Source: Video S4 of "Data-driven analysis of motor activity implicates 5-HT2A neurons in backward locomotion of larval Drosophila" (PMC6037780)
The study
The authors image activity in the isolated nervous system of Drosophila larvae, sort it into motor patterns, and test what neurons targeted by 5-HT2A-GAL4 (a GAL4 inserted into the serotonin receptor gene 5-HT2A) do in larval movement.

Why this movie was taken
It is a behaviour test in freely moving third-instar larvae on agar, fed all-trans retinal. CsChrimson is a red-light-gated channel that activates the neurons expressing it. The protocol is 660 nm light, 1 mW/mm², four 20 s pulses 20 s apart, at 25 °C under dim light; how much of it is shown is not stated. The genotype is printed at lower left: the movie opens with UAS-CsChrimson (control without GAL4) and ends with 5-HT2A>CsChrimson, cha3.3-Gal80, where GAL80 blocks GAL4 in cholinergic neurons. The caption also names 5-HT2A>CsChrimson; other genotypes in between are unsure. No fluorescent marker is described for this movie. Playback 2x; scale bar 1 mm.

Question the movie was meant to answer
How do larvae of each genotype move before, during and after red light, and do the genotypes differ?

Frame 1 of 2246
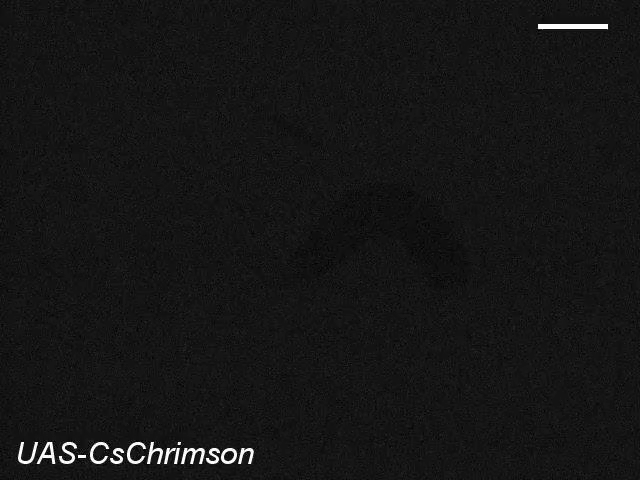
This control larva is in the dim, pre-stimulus state, with its body bent sideways into a broad arch, roughly 3 to 3.5 mm along its curve, a plausible size for a third instar. A single frame cannot tell a turn in progress from a held bend, and head and tail are not distinguishable at this contrast.

A larva moves by contracting segmentally repeated body-wall muscles against its fluid-filled body. From other work, central circuits in the ventral nerve cord drive motor neurons segment after segment: a wave from tail to head moves the animal forward, one from head to tail moves it backward, and stronger activity on one side bends it. Cholinergic sensory neurons report touch, stretch and noxious stimuli to these circuits.

The experiment asks what happens when 5-HT2A-GAL4 neurons are forced to fire. GAL4 would drive CsChrimson there, and red light would open the channel and depolarize the cells, with dietary retinal as chromophore. This animal carries UAS-CsChrimson without GAL4, so its neurons should make little or no channel. Any response to the light should therefore reflect the larva's own reaction to light or heat, the baseline for the other genotypes. The dim field fits red light being off.

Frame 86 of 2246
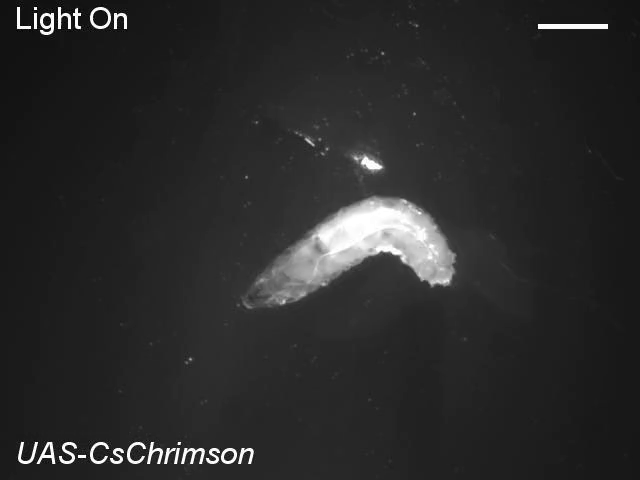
The control larva has entered the red-light period and, in this first lit view, shows no obvious whole-body reaction: it keeps the broad bend it held in the dark, neither rolled up nor strongly shortened. With no GAL4 to drive CsChrimson, that fits red light reaching neurons that have little channel to open. One lit frame cannot exclude a brief twitch at onset or a slower response.

The reflected light now probably resolves the body axis: the tapered end with dark internal streaks, likely mouthparts, is the head, and the blunt, knobbly end is the tail. The tail stayed nearly in place while the visible head end reached farther out, and the body now measures close to 4 mm. Some of that gain may only be a thin head that was hard to see in the dark. If real, it suggests small exploratory head movement rather than travel. The puckered inner edge fits body wall shortened and folded on the concave side.

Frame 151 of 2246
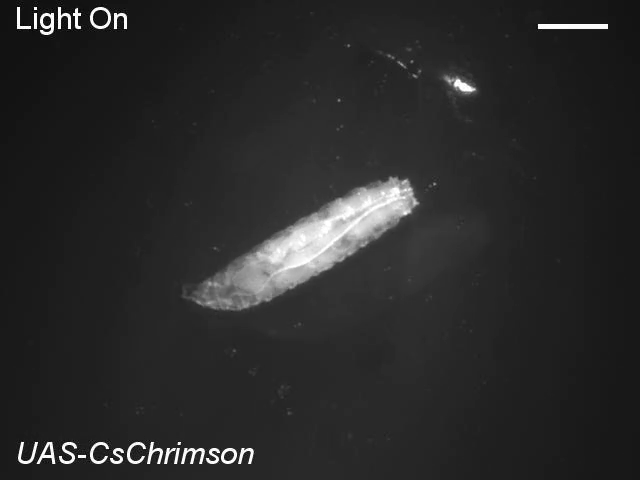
The control larva crawls forward under red light, so its locomotor circuits keep working during the pulse. Measured against marks on the agar, because the view was shifted late in the interval, head and tail both advance about 2 mm, and the body straightens as the tail is drawn in behind the head. The earlier head extension may therefore have been the start of this crawl.

The tail advances in about four discrete steps of roughly 0.4 to 0.6 mm, one every 12 to 16 frames, and the head becomes blunt and then thin again with them, as expected from repeated peristaltic strides. The bright lengthwise lines are probably air-filled tracheal trunks; they converge at the blunt end, where posterior spiracles would sit, supporting its identity as the tail. Their front portion buckles and then straightens, consistent with segments there shortening and re-extending. Tail-to-head motor waves would produce this, though the passage of one wave through single segments is not resolved. No rolling, backward crawling or sustained contraction appears, consistent with little or no CsChrimson without GAL4.

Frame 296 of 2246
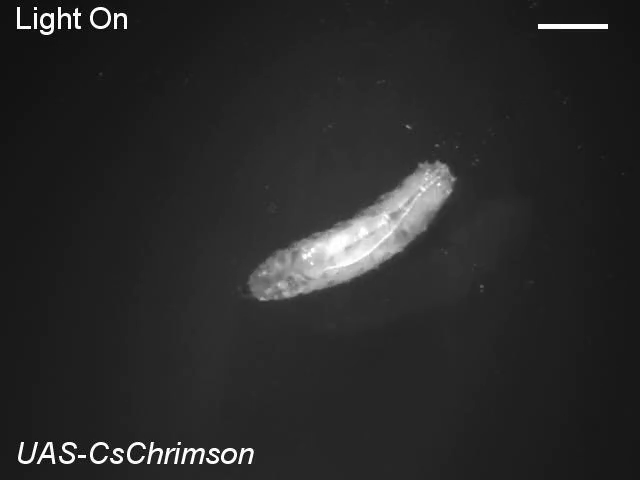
The control larva keeps crawling under red light and now steers, alternating head sweeps with forward strides. It first swings its head to one side while the tail stays put, then pulls its rear into the new line and straightens. After about six strides it sweeps its head to the opposite side, again over a nearly stationary tail. In the last step the head hardly advances and turns blunt while the tail moves up about 0.5 mm, shortening the body, as expected during a forward peristaltic stride. Against marks on the agar, the tail travels nearly 3 mm; the view is recentred repeatedly, hiding most of this.

Each sweep probably comes from stronger muscle contraction on one side of the anterior segments, with symmetric tail-to-head waves between. Such run-and-turn exploration is known in other larval work. Larval photoreceptors are also known to be poorly sensitive to 660 nm, so these may be spontaneous turns, but without a dark crawling bout a mild light effect on turning cannot be excluded.

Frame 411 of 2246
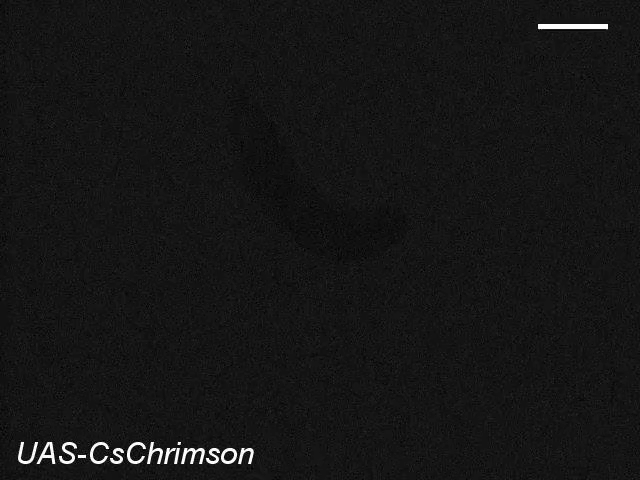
The control larva finishes its straight crawl under red light, then makes a sharp turn. Its head goes from thin and extended to blunt and back to extended, while body length dips from about 3.5 to 3.2 mm and recovers to 3.6 mm, as expected from continuing forward strides. The tail then stays almost fixed against nearby agar marks while the front swings sideways to roughly a right angle. This probably reflects strong one-sided contraction of anterior and mid-body segments, braced by a posterior still gripping the agar.

The bend is already present with the light on, so loss of light cannot have started it. After light-off, the faint silhouette shows a broader arch with its tapered, probably head, end farther out. The larva seems to be extending its front segments along the new heading, much as it did after earlier sweeps. This single dim view shows no obvious rebound such as rolling or sustained shortening, consistent with little or no CsChrimson without GAL4, but it cannot exclude a brief off-response.

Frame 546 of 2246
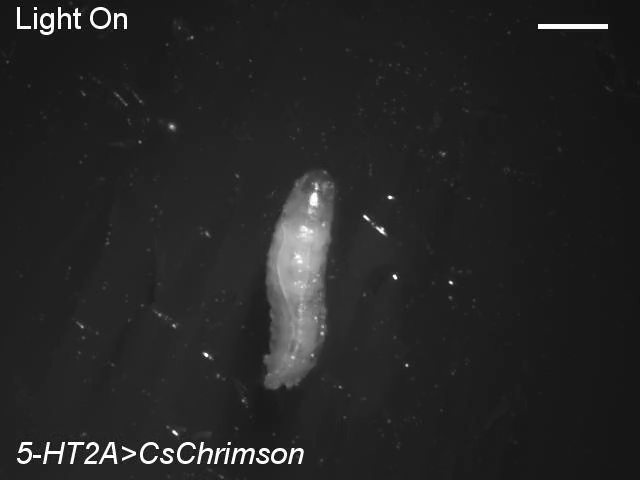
The control larva partly opens its bend in the dark over a nearly stationary tail, again without rolling or obvious sustained shortening. A different larva follows, 5-HT2A>CsChrimson, whose GAL4-targeted neurons can now be depolarized by red light.

Before the pulse this animal bends and stretches its body normally. From a nearly straight posture its front swings to one side, its tapered, probably head, end extends to about 3.3 mm body length, then the body shortens and blunts to about 2.7 mm. The tail moves little against the agar, so this is mostly head sweeping and probing, perhaps with a weak stride, and sets its own baseline.

In the first lit view the larva is about 3.1 mm long and gently curved, neither rolled up nor strongly shortened. CsChrimson should open within milliseconds, but a whole-body response depends on how the driven neurons recruit motor circuits. This re-lengthening fits ordinary movement already under way; one view cannot show an effect of activation.

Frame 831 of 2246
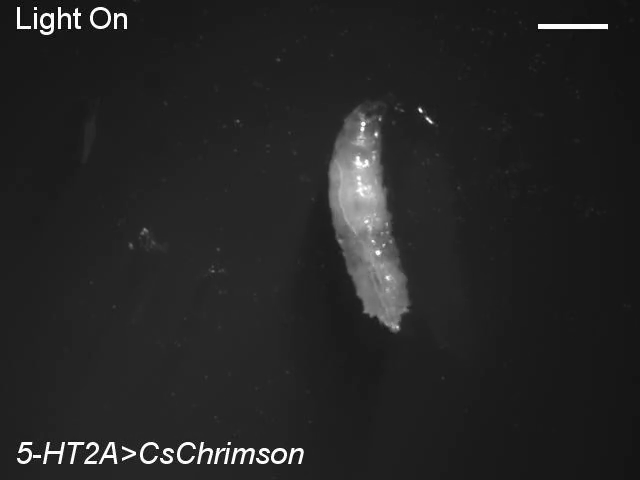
The 5-HT2A>CsChrimson larva crawls backward throughout this lit stretch, starting almost at once. Within about 8 frames of the first lit view the head is already being pulled back; by about 16 frames it has withdrawn about 1 mm and the tail has pushed out more than 0.5 mm. As this happens the front segments kink sharply to one side, then straighten within about 35 frames as retreat continues. In other work, left-right asymmetric contraction accompanies backward waves far more often than forward ones (PMC4637366), so the kink may belong to the start of retreat.

Recentring makes the larva look almost stationary, but against agar marks it moves tail-first by about 7.5 mm in about 13 strides of roughly 0.6 mm. In each, both ends rest while a zone of shortened, folded segments passes from mid-body to the rear; then the tail slides out and the head is drawn in behind. That fits head-to-tail contraction waves rather than tonic contraction. The stride interval lengthens from about 20 to 24 frames, so progress slows modestly.

The control crawled forward under the same light, so the reversal probably reflects CsChrimson-driven firing of 5-HT2A-GAL4 neurons engaging backward motor circuits. In other work, anterior noxious input, ascending cells and descending command neurons trigger such reversals (PMC6097840, PMC7605633). This movie cannot identify which targeted cells act here, or whether the serotonin receptor itself is involved.

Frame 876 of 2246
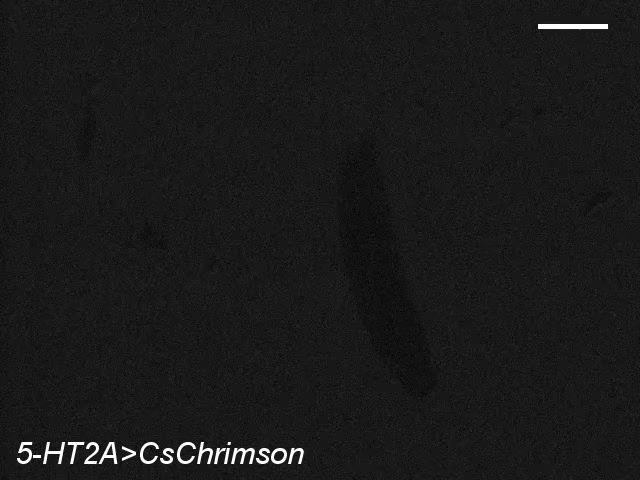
The 5-HT2A>CsChrimson larva keeps backing up to the last lit view, so retreat lasts throughout the sampled part of the pulse without obvious fading. Against fixed agar marks, tail and head each shift about 0.6 mm tail-first. The tail gains more at first, then the head catches up, and body length stays near 3.4 mm. This staggered advance fits segments shortening and re-extending in turn, as in repeated backward strides.

By the first dark view the tail has moved about 0.35 mm farther while the head has hardly moved, so the body is longer, roughly 3.8 mm, though the backlit outline makes the ends less certain. CsChrimson should close quickly once the light goes off, but the motor circuits could still complete a wave already under way. The stretched posture could therefore be a stride finishing or the front relaxing as retreat stops. No rolling or forward crawling is visible yet; later dark views must show whether the reversal depends on continued light.

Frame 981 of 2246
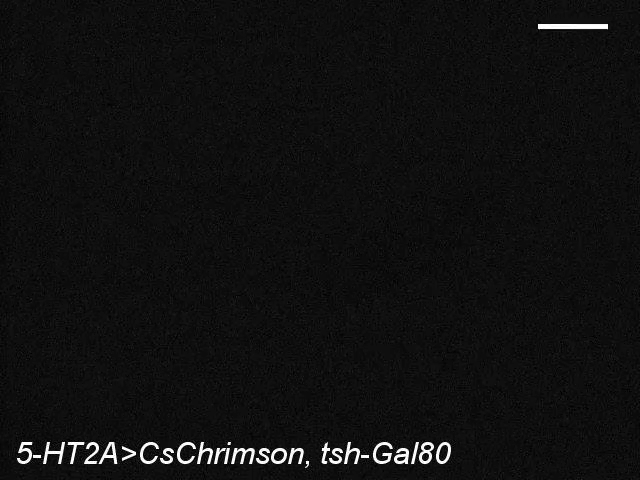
The 5-HT2A>CsChrimson larva stops retreating after light-off. Against agar marks its ends shift by less than about 0.1 mm, where its lit pace would have carried it roughly 0.5 mm. Lit strides also contained rests nearly this long, but there the head followed each tail step within about 4 to 8 frames. Here the tail had stepped out and the head never followed, so the cycle halts part-way and the body stays stretched. That fits CsChrimson closing and the backward drive fading before a new wave starts at the front. The clip ends too soon to show forward crawling resume.

The next larva is 5-HT2A>CsChrimson, tsh-Gal80. In other work, tsh-Gal80 blocks GAL4 mainly in the ventral nerve cord, so CsChrimson should remain mostly in the brain and other tsh-negative cells. This tests where the reversal-driving neurons lie.

Before stimulation this animal crawls in a nearly straight line with its tapered, presumably head, end leading. It advances about 4.5 mm while the head goes from thin to blunt to thin repeatedly and body length varies between about 3.1 and 3.5 mm, as in forward peristaltic strides. Its forward circuits therefore work at baseline. The final near-black view, probably a lighting change, shows too little to judge posture or response.

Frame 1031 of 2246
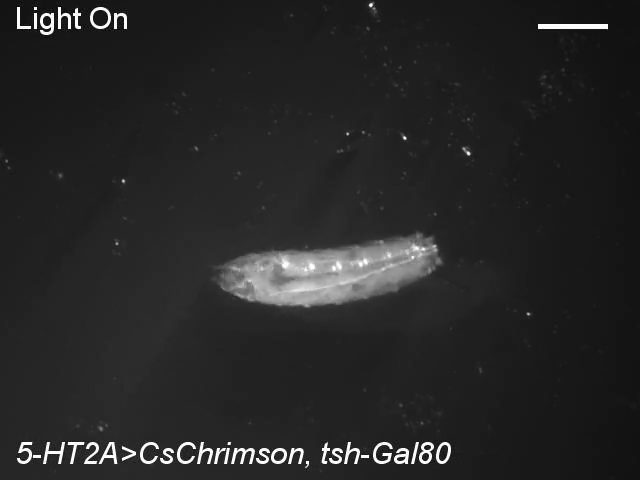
The 5-HT2A>CsChrimson, tsh-Gal80 larva crawls forward under red light, with none of the retreat seen without tsh-Gal80. Against agar marks, the tapered head and the spiracle-bearing tail each advance about 2.3 mm head-first in about three strides over the lit views. Within each stride the spiracle-bearing end moves up in a step and then pauses, while the head turns blunt and thin again, as expected of forward peristalsis. The front is slightly angled in the first lit view, and the rear then swings into its line, a gentle turn rather than a stop or reversal. The pace is no faster than this animal's crawl in the dark.

Forward circuits therefore outcompete any backward drive here. The simplest reading is that reversal needs CsChrimson in tsh-expressing cells, probably in the nerve cord, and that activating the remaining brain neurons is not enough. This is one animal over part of a pulse, so a delayed reversal remains possible.

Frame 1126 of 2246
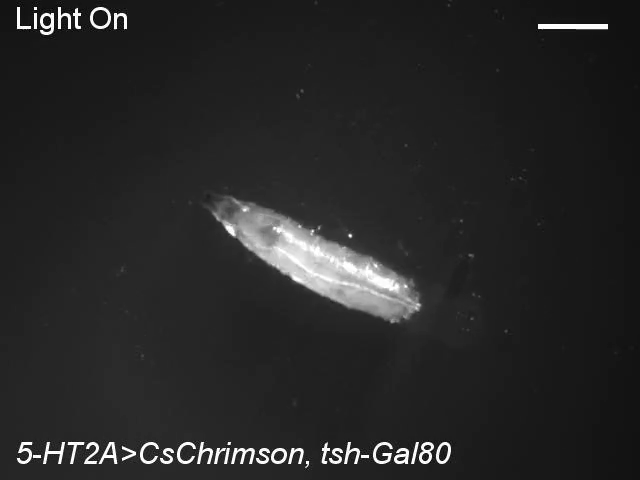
The 5-HT2A>CsChrimson, tsh-Gal80 larva keeps crawling forward throughout this lit stretch, so the earlier caveat about a delayed reversal weakens. Against agar marks, head and tail each advance roughly 5 mm head-first, at a pace close to that of the previous lit views, with no sustained stop or backward step. The travel comes in about seven strides of roughly 0.65 to 0.7 mm, one every 13 to 14 frames: the tail steps up, rests briefly and steps again, while the head alternates between blunt at about 3.2 mm body length and thin at about 3.6 mm.

The heading swings gradually by about 30°, with the rear following, which suggests a mild left-right bias in contraction along with forward waves rather than a distinct head sweep. Forward rhythm generation in the nerve cord therefore appears intact, and any CsChrimson-driven brain activity is not enough to reverse it. The unchanged pace gives no sign that light speeds or slows this larva's crawl during the pulse.

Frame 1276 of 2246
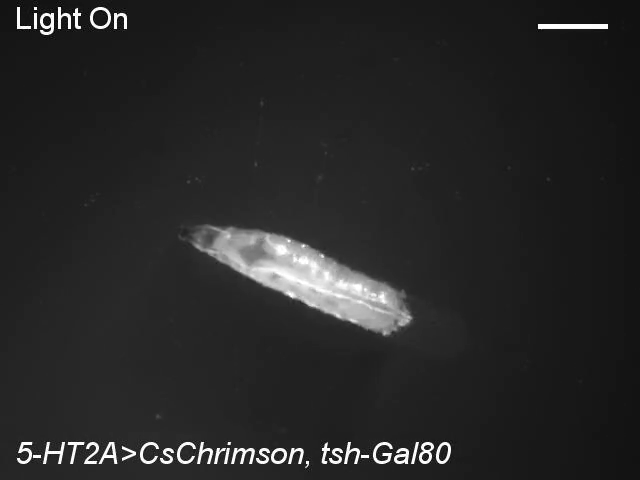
The 5-HT2A>CsChrimson, tsh-Gal80 larva keeps crawling forward under red light, without a stop, a reversal or a clear head sweep at any view, so a delayed retreat now looks unlikely within the pulse. One agar mark that can be followed through the first half is left behind the tail, giving about 3.5 to 4 mm of head-first travel. That pace is close to the previous interval, so the larva shows neither obvious fatigue nor progressive slowing.

The head alternates between thin and extended and blunt and drawn in, while body length ranges from about 3.35 to 3.55 mm. This indicates repeated strides, with anterior segments shortening and re-extending as tail-to-head motor waves probably reach them. The front finally angles slightly aside, a mild steering correction.

Sustained forward rhythm supports reversal depending on tsh-expressing cells. However, one larva cannot show that the remaining neurons have no effect, and CsChrimson expression is not visible here.

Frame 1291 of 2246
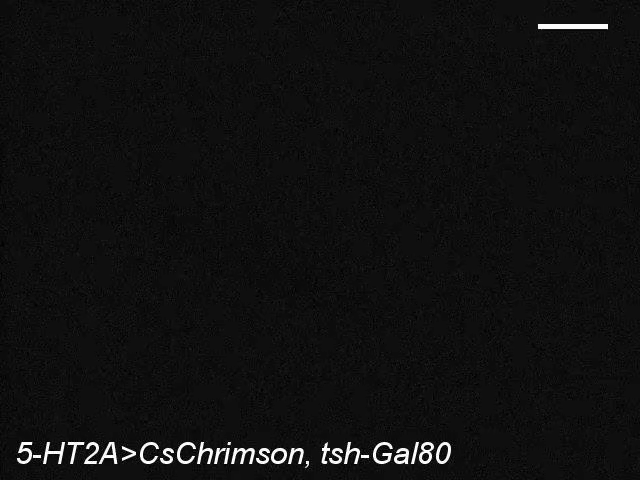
The red light has gone off for the 5-HT2A>CsChrimson, tsh-Gal80 larva, so any CsChrimson in its remaining targeted neurons should now be closing, but the animal's response cannot be seen. The "Light On" label is gone and the field is too dark to show even an outline, probably because the camera has not yet adjusted to the dim light. Whether the larva continues its stride, pauses or turns is therefore unknown.

The last lit view, only a few frames before the darkness, still shows an extended, nearly straight body with a thin head, as in the preceding forward crawl. No reversal was thus seen at any sampled view up to the end of the pulse, unlike in the larva without tsh-Gal80. This supports a need for tsh-expressing cells in the backward response, though still from one animal. Later dark views are needed to judge any off-response.

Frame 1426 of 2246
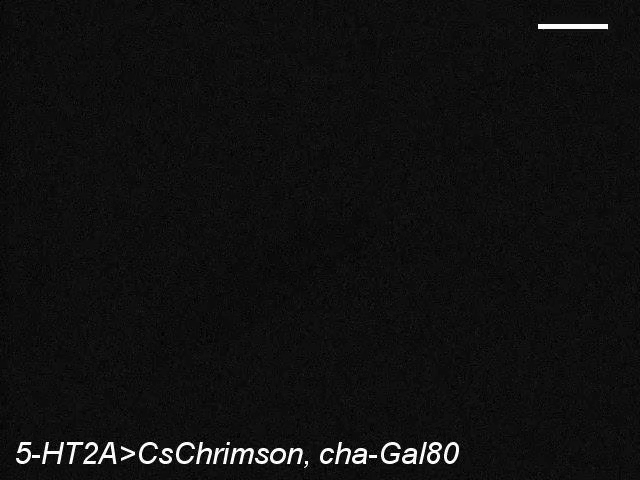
The tsh-Gal80 larva reappears briefly in the dark after its pulse, still straight and extended. Its body goes from about 3.5 mm to a blunt 3.1 mm and back to a thin 3.5 mm while both ends shift about 1 mm head-first in the view. This fits a forward stride continuing after light-off, without reversal or rolling, although no agar mark is there to exclude recentring. The field is then empty of any larva.

A new larva, 5-HT2A>CsChrimson, cha-Gal80, makes a strong sideways bend and then re-extends before any visible red-light activation. From a shallow curve about 3.5 mm long, its two ends swing toward each other into a tight C; the tapered, presumably head, end then reaches out and the body straightens to almost 4 mm along a new diagonal. Strong muscle contraction on one side, then its release, probably produces this, as in a head cast followed by a turn. It shows that this animal can bend and stretch at baseline.

GAL80 should block CsChrimson in cholinergic neurons, which in Drosophila include most sensory neurons and many central excitatory neurons. If red light no longer causes retreat, the reversal would depend on cholinergic targeted cells. The final near-black view, probably a lighting change, keeps only a faint diagonal shadow and shows no response.

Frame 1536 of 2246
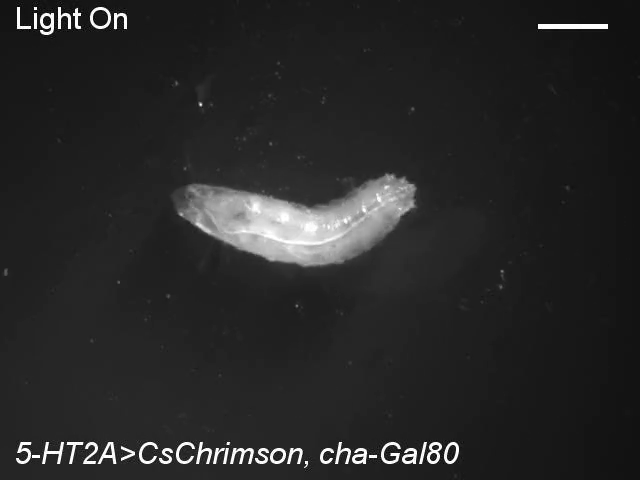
The 5-HT2A>CsChrimson, cha-Gal80 larva crawls forward and then casts its head under red light, without the retreat of the larva lacking GAL80. After a stretched first lit view, once agar marks can be followed, tail and head each advance roughly 1.5 to 2 mm, with the dark-tipped, tapered head leading. The tail gains slightly more at first, then the head, as in forward strides. The head next turns blunt and deflects aside while the tail barely moves, then swings about 2.4 mm to the other side as the tail follows by about 0.5 mm. Stronger anterior contraction on alternating sides probably produces these casts, which resemble the control's steering.

Reversal therefore probably requires CsChrimson in cholinergic cells. Together with the tsh-Gal80 result, cholinergic neurons in the nerve cord become plausible candidates, though sensory neurons could also be affected and the two blocks need not remove the same cells. This is one larva, and a later reversal remains possible.

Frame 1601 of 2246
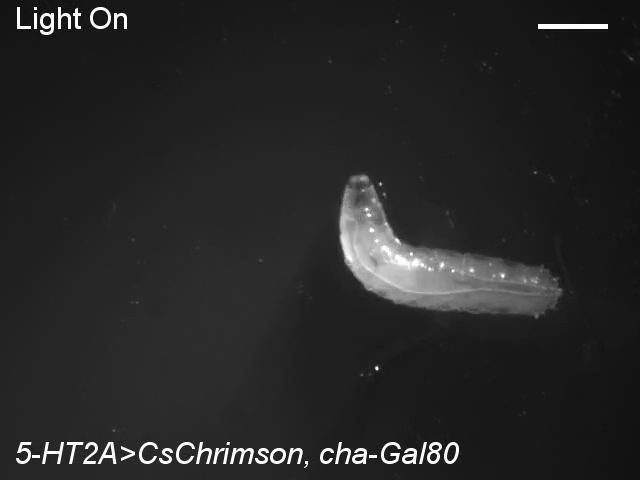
The 5-HT2A>CsChrimson, cha-Gal80 larva turns its last head cast into a forward run under red light, then steers again. Its rear first swings into line behind the head, straightening the body. Measured against agar marks, both ends then travel about 3 to 3.5 mm head-first. The head alternates between blunt and extended, body length varies from about 3.4 to 3.8 mm, and the tracheal trunk buckles toward the front, as expected when tail-to-head contraction waves shorten and re-extend the segments.

The head then deflects slightly to one side and swings nearly 2 mm to the other, bending the body almost to a right angle over a nearly stationary tail. Anterior muscles on the new concave side are probably contracting more strongly while the rear grips the agar.

Run-and-turn circuits therefore remain usable, and a delayed reversal looks less likely. This strengthens the case for cholinergic targeted neurons driving retreat, although one larva cannot confirm that GAL80 silenced them all.

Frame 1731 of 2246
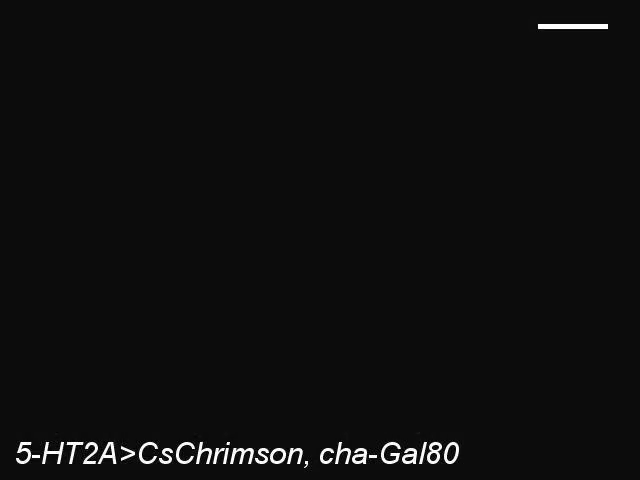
The 5-HT2A>CsChrimson, cha-Gal80 larva decides its turn by casting its head both ways, then resumes forward crawling until the light goes off. The head swings nearly 2 mm to the opposite side, then more than 3 mm back, folding the body into a tight hook, while the tail stays fixed against the agar. One-sided contraction probably shifts from one flank to the other, braced by the gripping rear. The larva then keeps the second direction: its rear unbends into line and, against agar marks, both ends advance a little over 2 mm head-first, as body length goes from about 3.6 to 4 mm in the last lit view. This fits forward strides.

No retreat or sustained rolling was seen in any sampled lit view, which further supports cholinergic targeted cells being needed for the reversal, though still in one larva. With the label gone and the field black before the camera adjusts, its off-response cannot be judged.

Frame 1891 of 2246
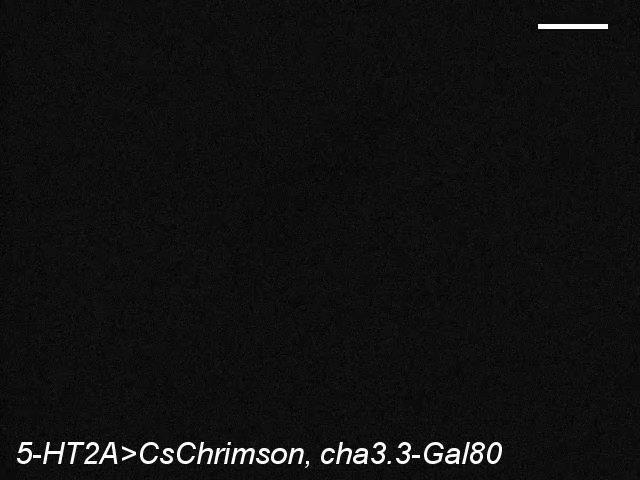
The 5-HT2A>CsChrimson, cha-Gal80 larva keeps crawling forward after light-off: against agar marks its tail advances nearly 3 mm head-first across the dark views, at about its lit pace, with the tapered head leading and turning from thin to blunt to thin. At the end the head swings aside over a body still about 3.7 mm long, a new steering movement. No reversal, rolling or strong shortening appears, so light-off leaves run-and-turn behaviour unchanged here, though the first black views could hide a brief pause.

The next larva carries cha3.3-Gal80, probably a different choline acetyltransferase promoter fragment driving GAL80. It offers another test of cholinergic neurons, because two such lines may not silence identical cells. In the dark it crawls forward: its tapered, presumably head, end leads, and faint agar marks are left behind over at least 3.5 mm of travel, with body length near 3.6 to 3.9 mm and a mild curve that comes and goes. Its forward motor rhythm therefore works at baseline. The final near-black view, probably a lighting change, shows no response yet.

